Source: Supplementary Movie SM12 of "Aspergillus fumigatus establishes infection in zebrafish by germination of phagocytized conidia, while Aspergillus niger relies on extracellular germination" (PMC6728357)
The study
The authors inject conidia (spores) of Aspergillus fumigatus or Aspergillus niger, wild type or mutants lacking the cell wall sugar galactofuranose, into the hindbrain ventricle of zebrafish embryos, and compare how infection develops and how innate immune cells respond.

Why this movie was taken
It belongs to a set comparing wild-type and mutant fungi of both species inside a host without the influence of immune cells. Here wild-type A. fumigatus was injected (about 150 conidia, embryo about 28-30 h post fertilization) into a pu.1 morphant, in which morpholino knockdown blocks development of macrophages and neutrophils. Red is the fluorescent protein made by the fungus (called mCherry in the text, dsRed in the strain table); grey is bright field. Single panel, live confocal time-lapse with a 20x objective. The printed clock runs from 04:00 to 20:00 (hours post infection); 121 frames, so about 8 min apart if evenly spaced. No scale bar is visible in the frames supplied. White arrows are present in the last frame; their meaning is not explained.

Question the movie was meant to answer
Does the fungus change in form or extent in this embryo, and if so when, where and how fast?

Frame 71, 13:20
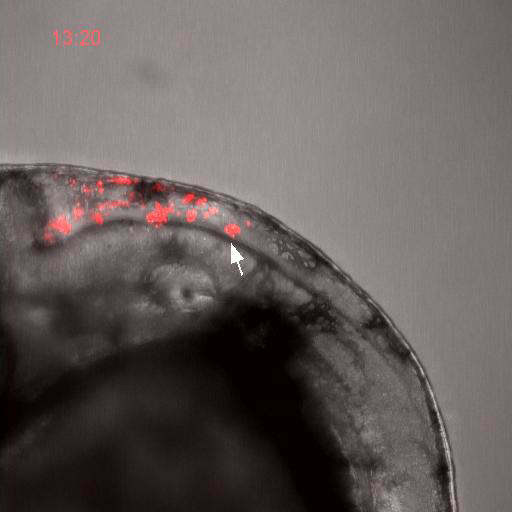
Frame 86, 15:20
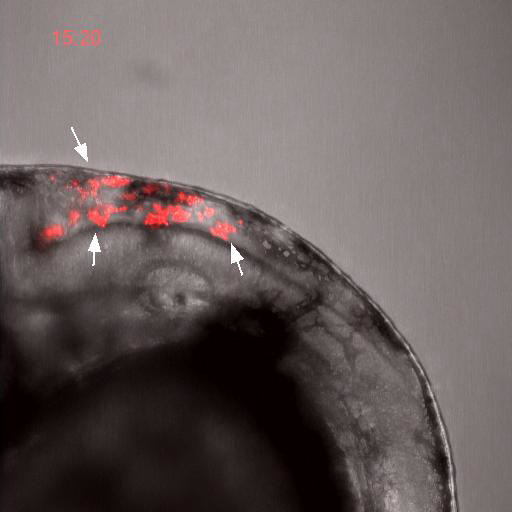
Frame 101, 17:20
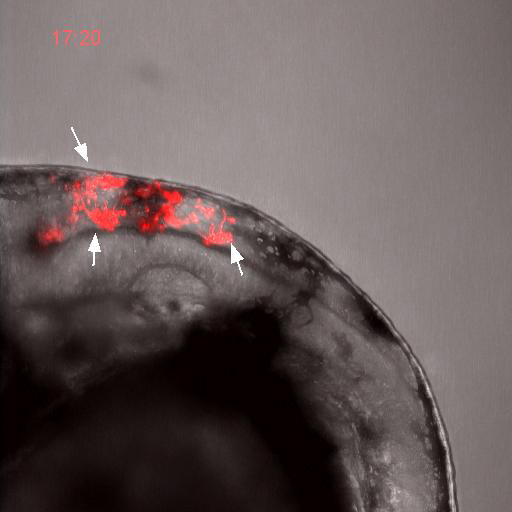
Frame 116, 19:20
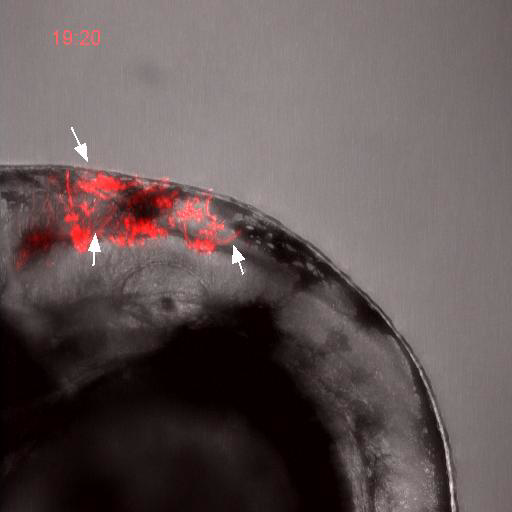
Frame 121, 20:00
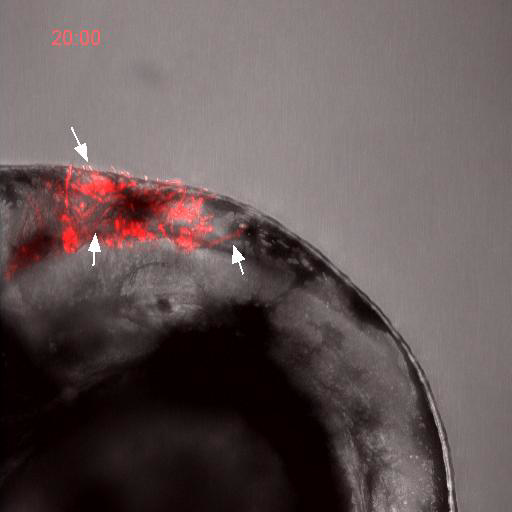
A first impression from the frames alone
Hyphae leave the embryo through the dorsal roof before any clearly cross the neuroepithelial floor, and many exit sites appear within about two hours. The frames show fine labelled tips beyond the dorsal outline from about 18:00, at a few separate sites by 19:04 and along most of the infected roof by 20:00. The floor has no resolved crossing, although clumps lie directly on it. Clumps germinated at different times, yet breaches cluster late. Either the roof and skin become permissive over a short period, or many hyphae reach the roof at similar times. Possible causes are a thin roof, an injection opening, outward oxygen tropism, or simple geometry, since spores also lay directly under the roof. A single injection hole explains one exit better than many. The direction and clustering are seen; the causes are inference.

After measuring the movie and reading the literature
Mould threads pierce embryo skin at several places
In one zebrafish embryo lacking immune cells, mould threads growing in the hindbrain cavity came out through the skin at four or five separate places over about two hours, but fungus also crossed the line of the cavity floor at about the same time, so this movie does not show that the outer wall gave way first.

The test that would settle the order of crossing, depth-resolved scoring of roof and floor, cannot be run on this flat movie, and there is only one wild-type A. fumigatus morphant embryo.

In that embryo, whose macrophages and neutrophils were prevented from forming, spores swell and sprout within a shallow hindbrain ventricle. The first reader claimed that hyphae leave through the roof at many sites within about two hours, and before any cross the floor.

The first claim holds. Against an outline stable to under 1 px, red signal outside is near zero in frames 86-102, doubtful at 103-105, secure from 107 (18:08) and highest at 20:00; a band further out stays empty. Four or five separated sites are outside together late on, and tips show in bright field. The early signal fluctuates, and a second outline method finds almost none at frames 111-113.

The second claim is not supported. Fungus interrupts the dark floor line by frames 105-109, and signal below the frame-96 line starts at 103-105, no later than exit. The floor was sinking beforehand, so that date may be early, and clumps might indent tissue rather than enter it. Roof-first is therefore unsupported, not disproved.

Other movies: 2 of 5 show multi-site exit, both wild-type A. niger, about 3.5 hours earlier. Two slow-growing mutant movies and one A. fumigatus movie with leukocytes show none in the frames viewed, but one mutant movie loses most of its signal and another has a blurred edge. Injection was through the otic vesicle, so a needle hole in the roof does not explain several dorsal exits.

The simplest account, inferred, is near-simultaneous germination in a narrow cavity, with hyphae reaching both boundaries at similar times. Against it, the uppermost clump sat about 4 px beneath the surface for four to five hours, and in the A. niger morphant long filaments run mainly outward from spores on the floor. A resistant surface or a directional bias is possible; neither was tested, and hyphae are easier to see outside than in dark tissue.

The passages read do not discuss exit, and the arrows mark germination. The paper's model cartoon, Fig. 7, nevertheless draws hyphae projecting out of the embryo and into deep tissue for both species. Searches found no paper timing roof against floor crossing. What remains is an event the authors already drew, timed in one embryo.

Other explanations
1. Outward bias (oxygen, nutrients, or a roof softer than the floor), about 0.2. For: mainly outward filaments by eye in SM10 and, less clearly, early SM15 (not counted). Against: in SM12 floor-line crossing is no later and larger in area; SM15 at 19:30 grows in every direction; hyphae are easier to see outside than in dark tissue. Cause untested.
2. Skin becoming permissive over a short period (for example a dying embryo), about 0.1. For: the wait beneath the surface, clustered late exits and darkening tissue. Against: exits spread over about 2 h and still increasing at the end; A. niger embryos breached earlier. That comparison is between species and few embryos, so it does not exclude this.
3. Injection opening as cause of the many exits, under 0.03. Methods: injection into the ventricle via the otic vesicle; 4-5 separated exits.
4. Projection, drift or display artefact, under 0.05 for the exits from frame 107: stable outline, empty control band, tips in bright field, and long free filaments outside in SM10 and SM15. For floor entry, projection or indentation cannot be excluded.

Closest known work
PMC6728357 (source, opened) is the nearest: same material; Fig. 7 draws hyphae outside the embryo and in deep tissue. It does not time exits or compare roof with floor. Left as new: only the timing and number of exits in one embryo (from about 18:00, 4-5 sites).
PMC8986117 (opened, passages): A. fumigatus in larval zebrafish, invasive hyphae scored by branching at days 1-5; no roof exit or direction in the passages read.
PMC4631785 (opened, passages): Mucor circinelloides in the zebrafish hindbrain, filamentous growth in dead larvae, spores scored as outside the ventricle; different fungus, no order of crossing in the passages read.
PMC4063936 (opened, passages): A. fumigatus isolates; passages returned concern culture growth.
PMC10863406 (opened; search for skin, outside, breach gave no match).
PMC6091969, PMC10174577, PMC7468521 (abstract openings only): zebrafish-Aspergillus germination and hyphal growth, and hyphal escape through lung epithelium; direction of exit not seen.

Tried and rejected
A first outline fit lay several px outside the embryo in some frames and was discarded. An automatic exterior mask across four movies missed the visible exits in the main movie, so its zeros for SM11 and SM13 are not used. A polar outline fit worked on the main movie but failed in the lower part of SM11 and SM13, giving false counts of tens to hundreds of px, and drifted inward late in SM10; only the SM10 onset (frames 79-91) is used, with agreement by eye. The floor trace jumped after about frame 106, so the frame-96 trace was used. A hole in the roof from injection was rejected from Methods; oxygen attraction is untestable here.

